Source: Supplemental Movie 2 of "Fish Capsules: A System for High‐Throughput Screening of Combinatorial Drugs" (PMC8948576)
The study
The authors build a system for handling living, non-anaesthetised zebrafish larvae in a microfluidic chip, embedding them in agarose and placing them in droplet arrays, so that drugs can be added and organs such as the brain and heart imaged.

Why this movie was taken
It is part of the description of the chip, at the stage where water flow is used to handle larvae, before agarose. The chip is clear PDMS on glass, with an array of vertical trapping channels between two parallel horizontal main channels (900 µm wide, 800 µm high). The trapping chamber becomes shallower, from 800 to 250 µm, to suit the shape of a fish head. Syringe pumps and valves drive the flow. The view is a single panel in plain transmitted-type colour imaging; no fluorescent marker is shown. Genotype and age are not stated for this movie (larvae of 6–8 days were used for drug screening). Scale bar 0.9 mm. Frame interval and playback speed are not given.

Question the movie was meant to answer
How do larvae behave in the chip under flow, and what positions and orientations do they take?

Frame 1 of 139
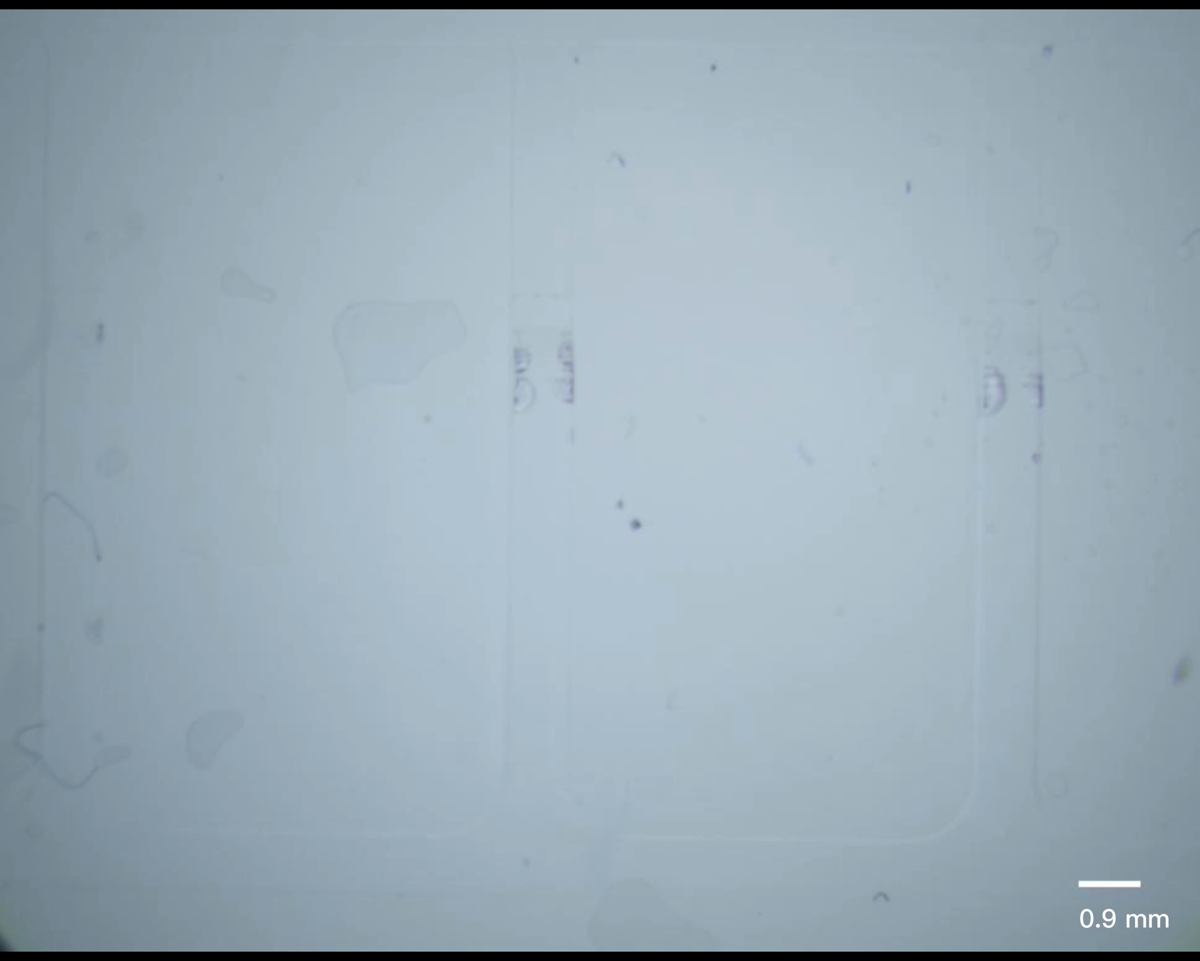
The system is a live, unanaesthetised zebrafish larva meeting flow in a narrow channel. At the 6–8 days used for drug screening, a larva is typically about 4 mm long, with a broad stiff head, large pigmented eyes, an inflated swim bladder and a slender muscular tail. Its size and shape set how it fits the channel, while its nervous system decides whether it drifts or swims. In other work, larvae sense water movement with lateral-line hair cells, the inner ear, vision and touch. Hindbrain and spinal circuits then drive alternating tail beats, and larvae often turn to face a current (rheotaxis). Sudden flow or contact can trigger a fast C-shaped escape bend through the Mauthner cells and related reticulospinal neurons.

The movie asks whether flow can carry such an animal into a trapping channel, and whether it arrives head or tail first. The channels are about as wide as the 0.9 mm bar, so a larva should have little room to turn once inside, and the shallowing chamber should stop the head.

No larva is in view yet: no eyes, pigmented trunk or tail appear in the channels, and the scattered specks and outlines lack larval anatomy. This is the empty baseline; one frame cannot show whether water is flowing.

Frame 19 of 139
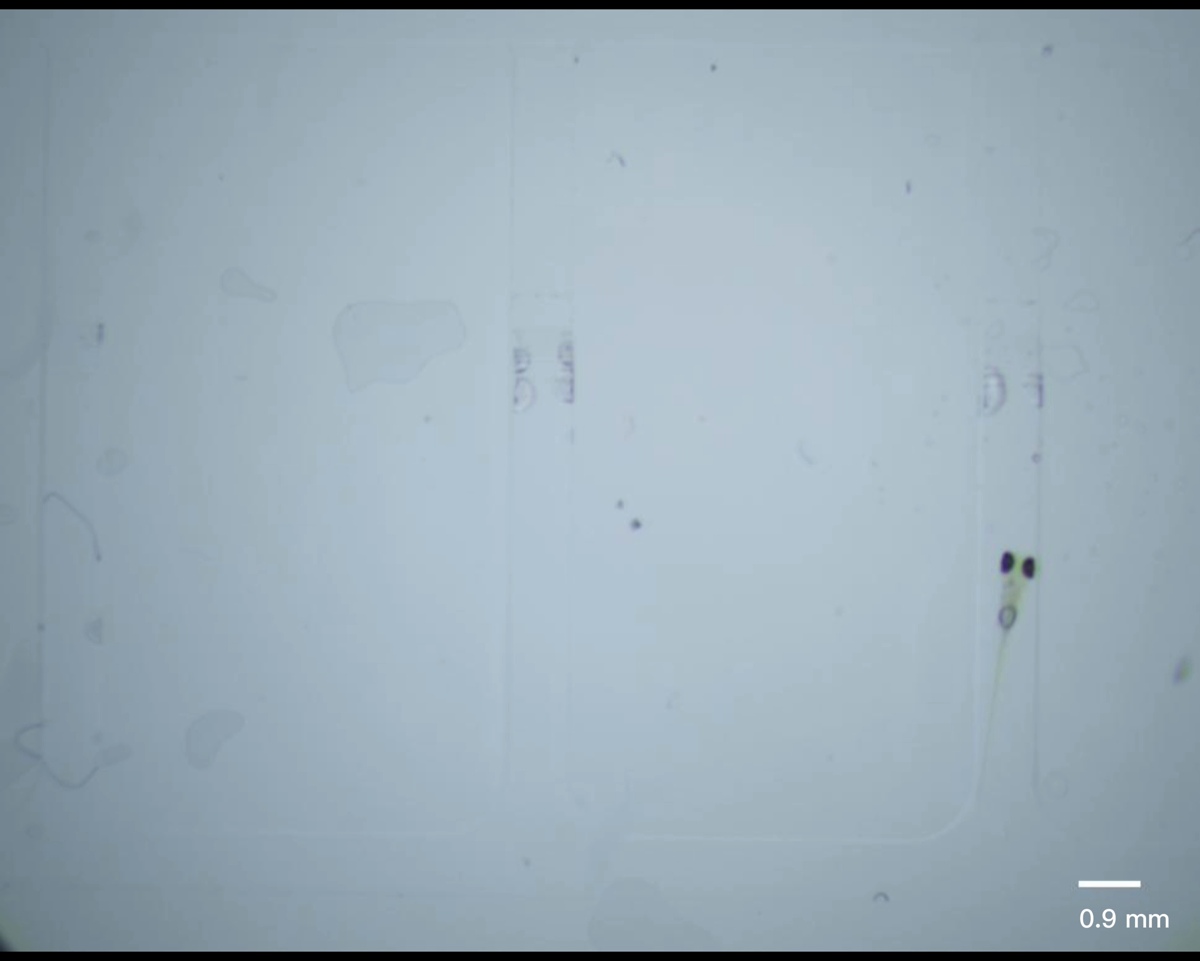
A larva has entered the trapping channel head first, most likely carried by the pumped water and perhaps steering a little itself. It comes into view at frame 9, travels along the main channel snout leading, turns about a right angle at the junction and moves up the side channel. Its stiff head and trunk swing round first, while the flexible tail trails in one smooth curve around the corner, then sweeps across to the downstream wall and nearly straightens. The postures show no alternating S-shaped tail wave or tight C-bend, which favours drift over vigorous swimming or escape, although brief tail beats could fall between frames.

Both eyes lie on either side of the midline, so the larva is not rolled onto its side. The rounded swim bladder behind the head looks gas-filled and probably supports this posture. Its advance is uneven: after steps of up to about 1.1 mm it stalls completely for one frame, just as the tail reaches the wall, then picks up to about 0.6 mm per frame. It ends slightly oblique, head near one wall and tail near the other. Wall drag or unsteady flow could explain the stall; it has not yet reached the structure farther along the channel.

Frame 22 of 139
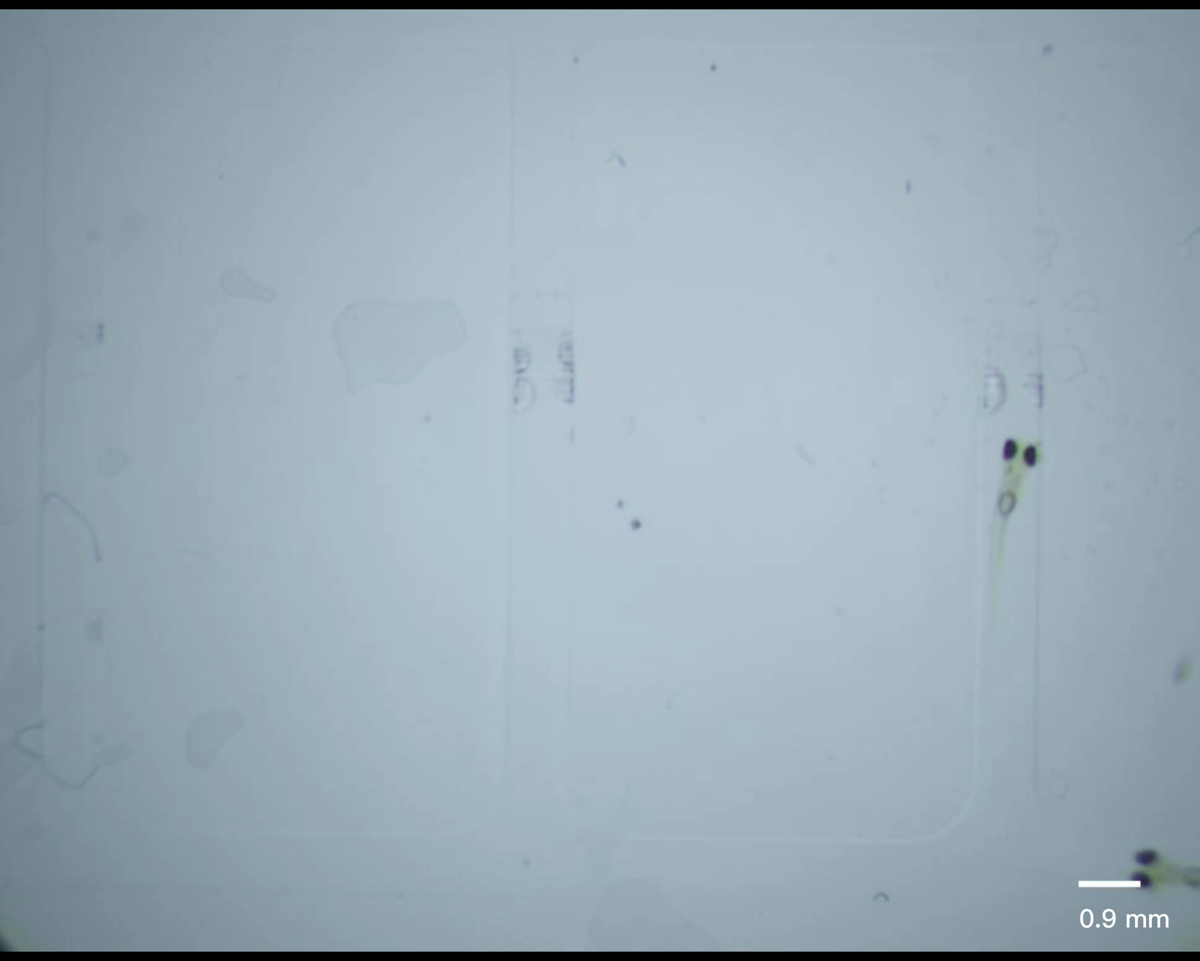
The first larva continues head first up the trapping channel, in an uneven advance: it creeps about 0.2 mm per frame, then jumps about 1.2 mm, stopping just short of the structure ahead. The slowing noted earlier was therefore temporary. A second larva enters the main channel head first in the same frame as the jump, so a pulse of pumped flow moving both animals is the simplest explanation.

The first larva keeps the same slight tilt, and its tail trails almost straight, as expected for a carried body. Zebrafish larvae also swim in short bouts that can cover a millimetre or so, so a brief tail beat between frames remains possible; skipped recording time could exaggerate the jump too.

The second larva shows both eyes side by side across its midline, so it too is probably upright. Its blurred head may reflect fast motion or a different depth.

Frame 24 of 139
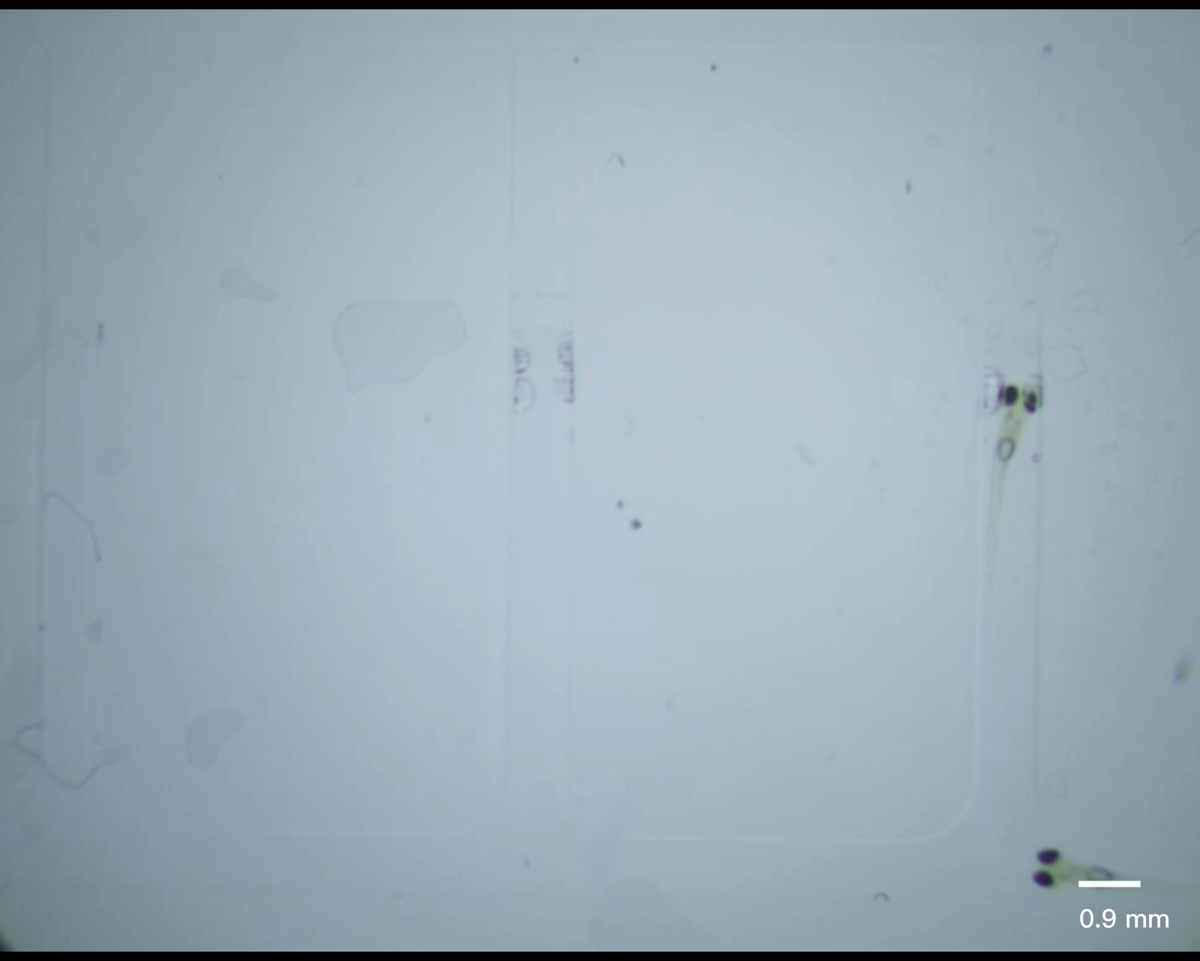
The first larva brings its head into the textured, probably shallowing, part of the trapping channel, while the second travels head first along the main channel to the mouth of the same channel. Both advance less in the first step than in the second: about 0.2 then 0.6 mm for the first, 0.5 then 0.9 mm for the second. Separate swim bouts would be unlikely to match like this, so the shared change strengthens the case for pumped flow carrying both, though uneven frame timing could contribute.

The first larva still holds its slight tilt, one eye close to the wall, with its tail trailing almost straight. Contact with wall or roof could stimulate touch-sensitive trigeminal neurons, but no escape bend appears. It was still advancing, so capture is not yet shown.

The second larva's swim bladder is now visible behind its paired eyes, supporting an upright posture. It has not begun to turn, and the first larva's body probably adds resistance to flow through that channel.

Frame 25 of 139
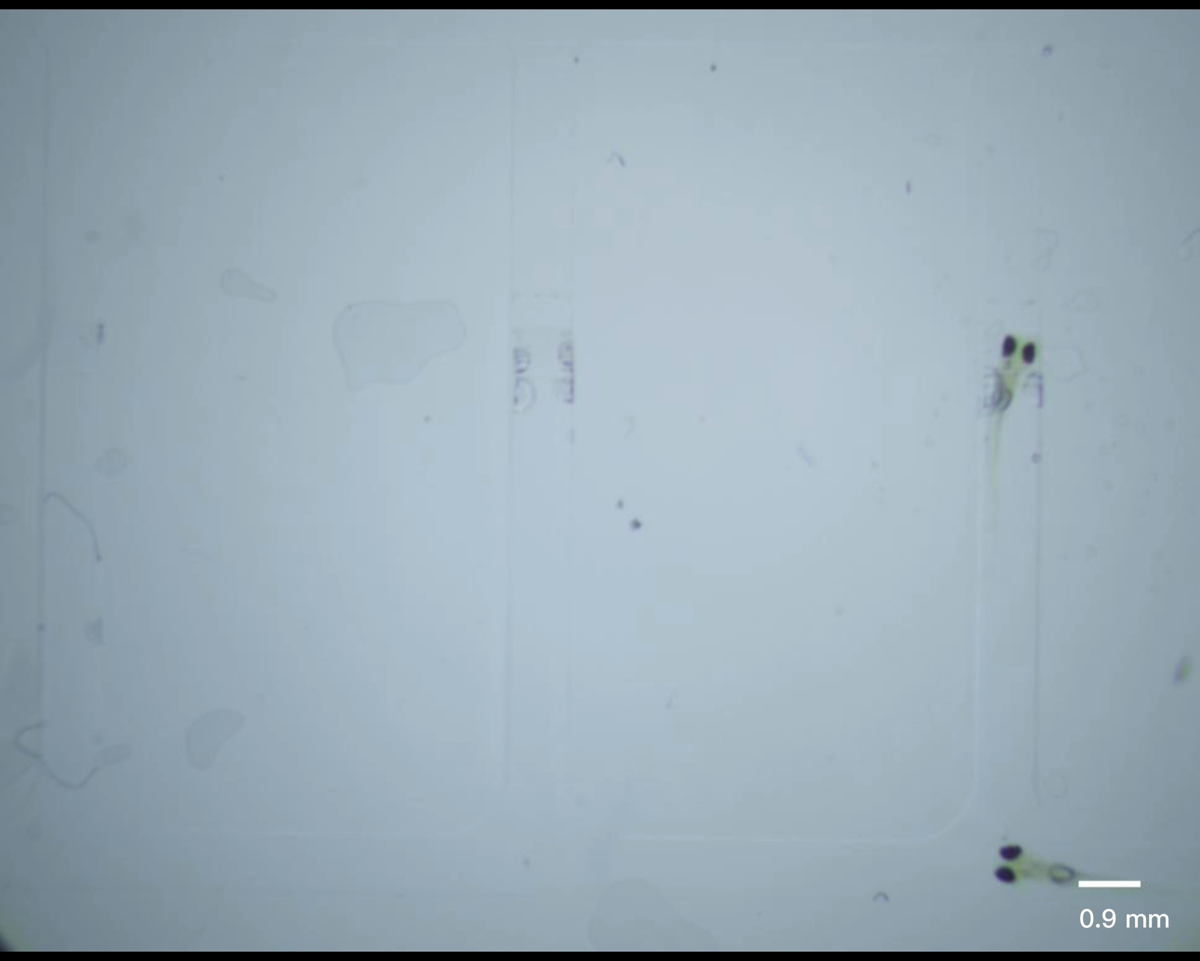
The first larva passes its head through the textured part of the trapping channel, advancing about 0.7 mm until its eyes lie beyond and its swim bladder sits level with it. The textured entrance therefore did not stop the head; whether the head has now reached the part shallow enough to hold it cannot be told while it was still moving. The larva keeps its slight tilt, paired eyes and nearly straight trailing tail, with no visible swimming wave or escape bend, so pumped flow still explains the advance best.

The second larva moves a similar 0.5–0.6 mm, bringing its head across the mouth of the same channel but still pointing along the main channel. The first larva turned into the channel at this junction; this one has not, even though its head is now opposite the opening. Its momentum counts for little at this scale, so its path probably depends on how the flow divides, and the occupied channel may draw less water. Active steering remains possible, but its straight body gives no sign of it.

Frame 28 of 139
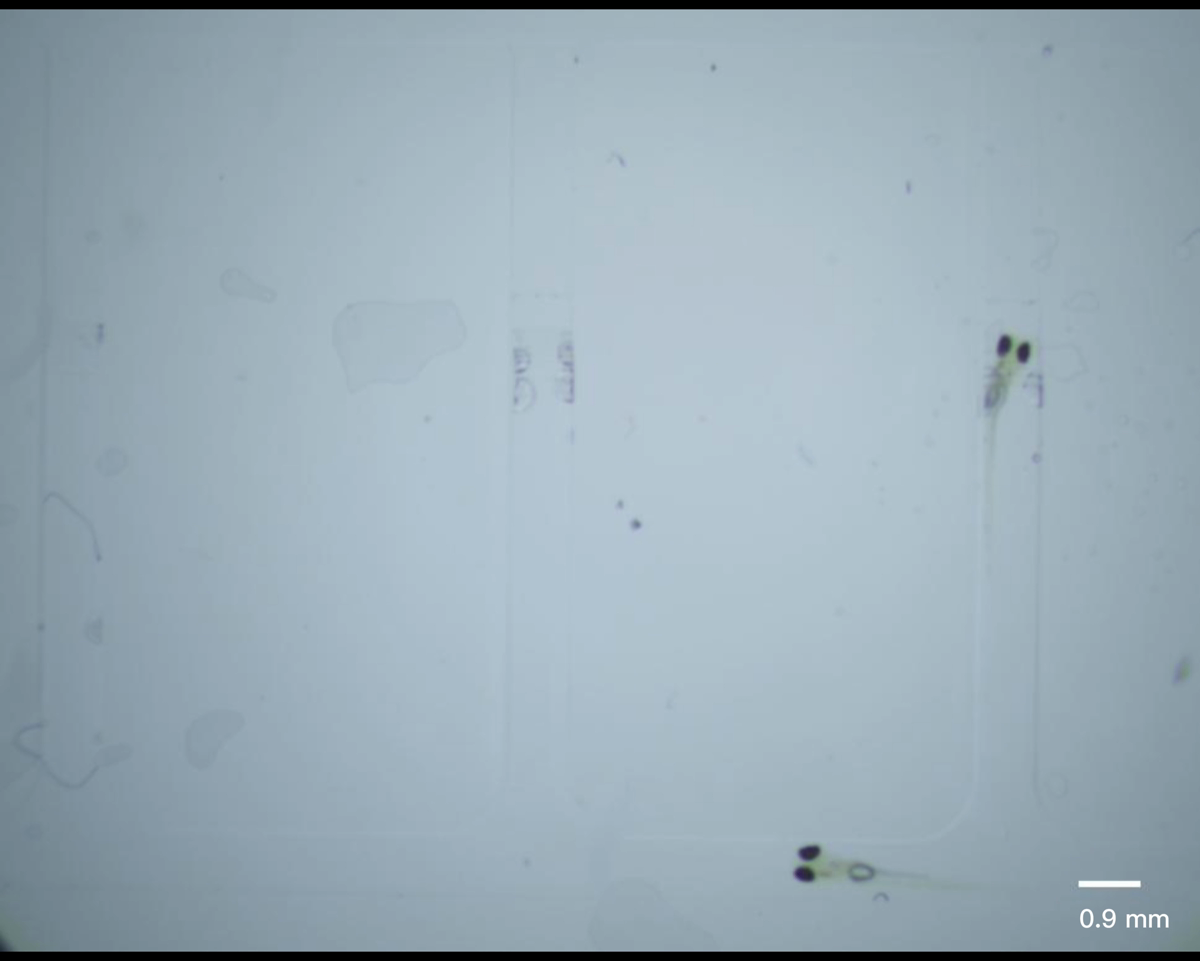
The first larva has stopped, probably because the chamber's falling roof now holds its broad, stiff head. Its eyes stay at the same depth in the channel, just beyond the textured part, while head and trunk shift sideways by only about 0.1 mm, bringing the tail close to one wall. No escape bend or swimming wave appears, so the animal seems to tolerate the contact, though choosing to rest there is not excluded.

The second larva bypasses the opening head first along the main channel, creeping about 0.1 mm, then moving about 0.7 and 2 mm in successive frames. The two animals' movements are now uncoupled, as expected if one is held while water carries the other. The lodged body probably raises its channel's resistance and diverts flow past it. The second larva's paired eyes and nearly straight tail still suggest upright drift, although a swim bout between frames could add to the last jump.

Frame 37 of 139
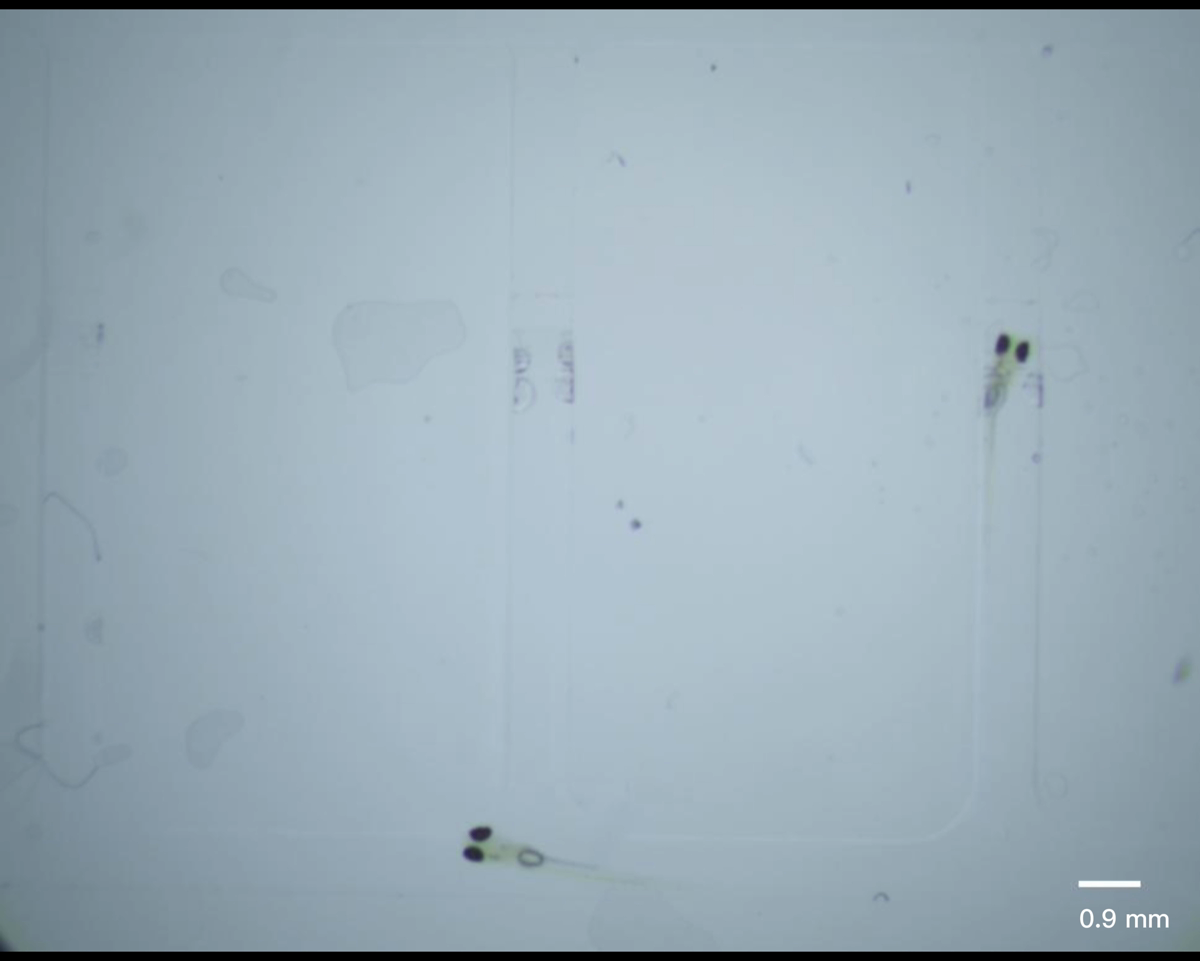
The second larva is probably still carried by water whose direction briefly reversed. It advances head first about 3.5 mm in uneven steps to the mouth of the next, empty trapping channel, slips back tail first about 1.2 mm over three frames at a nearly constant 0.3–0.4 mm per frame, then moves forward about 2.7 mm in a single frame. Through the retreat its head keeps pointing the same way and its tail stays nearly straight. Larvae swim mainly forward, so a steady backward slip without a turn strengthens the case for drift; a pump or valve adjustment is a likely cause. A bout could still have added to the last advance.

That advance takes its eyes past the opening, leaving its swim bladder beside it. Its body now slants, head shifted about 0.3 mm toward the trapping side, perhaps drawn by water entering the empty channel, though steering is possible.

The first larva holds its place throughout, even during the reversal. It may be wedged, or little of the backflow may reach it; its quiet posture cannot distinguish these.

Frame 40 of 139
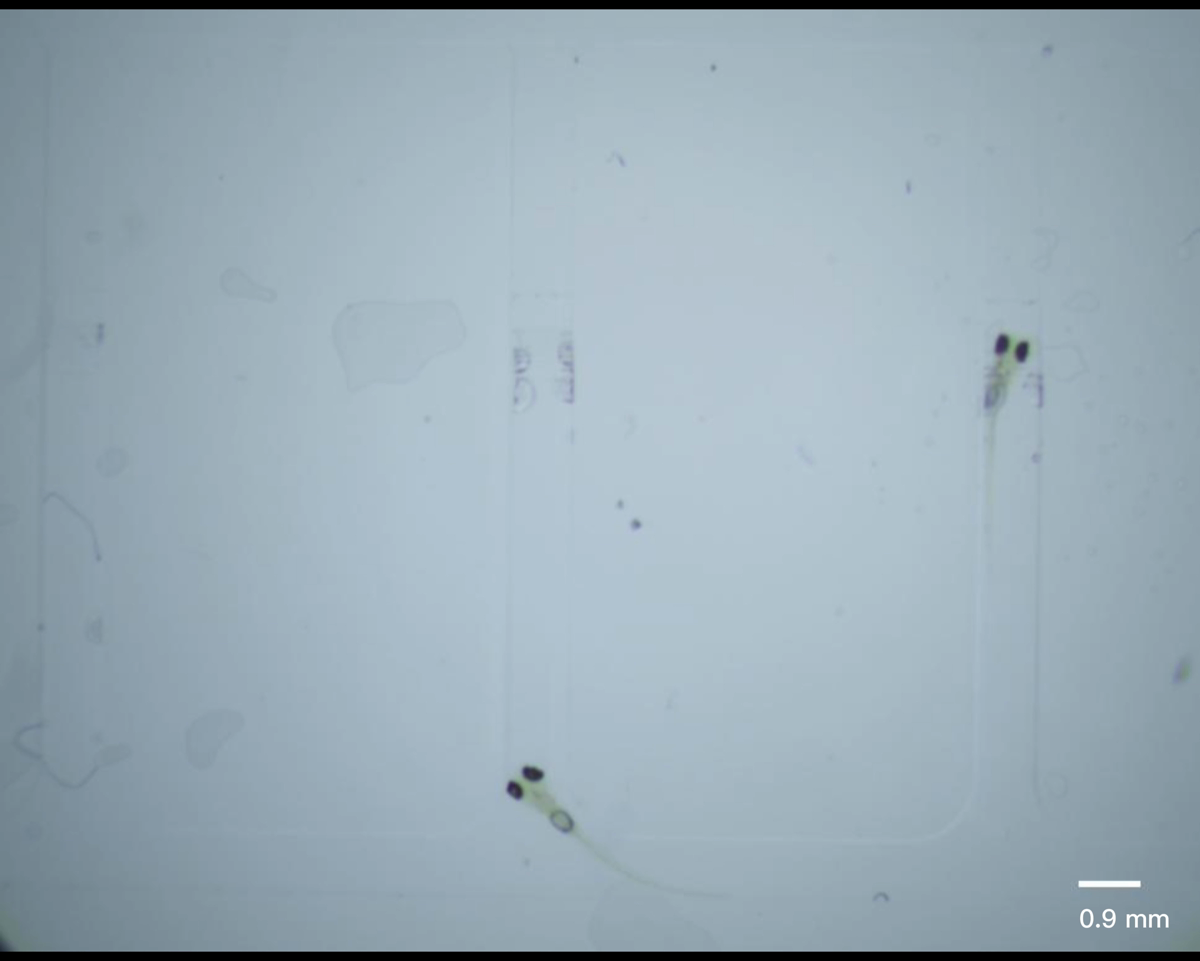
The second larva is now entering the empty trapping channel, most likely because a further brief backflow returned its head to the opening and water entering there drew it in. It first retreats tail first by about 0.6 mm while shifting about 0.4 mm toward the channel, with its tail still nearly straight. Backing without turning round again favours pumped flow over swimming.

The larva then pivots more than it travels. Its body axis swings from about 15° to 45° off the main channel, fastest between the second and third frames, while its eyes come close to the far wall of the entrance. The stiff head leads and the tail trails in one smooth curve, as in the first larva's turn. A gentle tail bend would also curve it toward this side, so active steering remains possible, but no swimming wave or tight C-bend appears. Advance almost stops in the last step, perhaps through wall contact or weaker flow.

The first larva stays held.

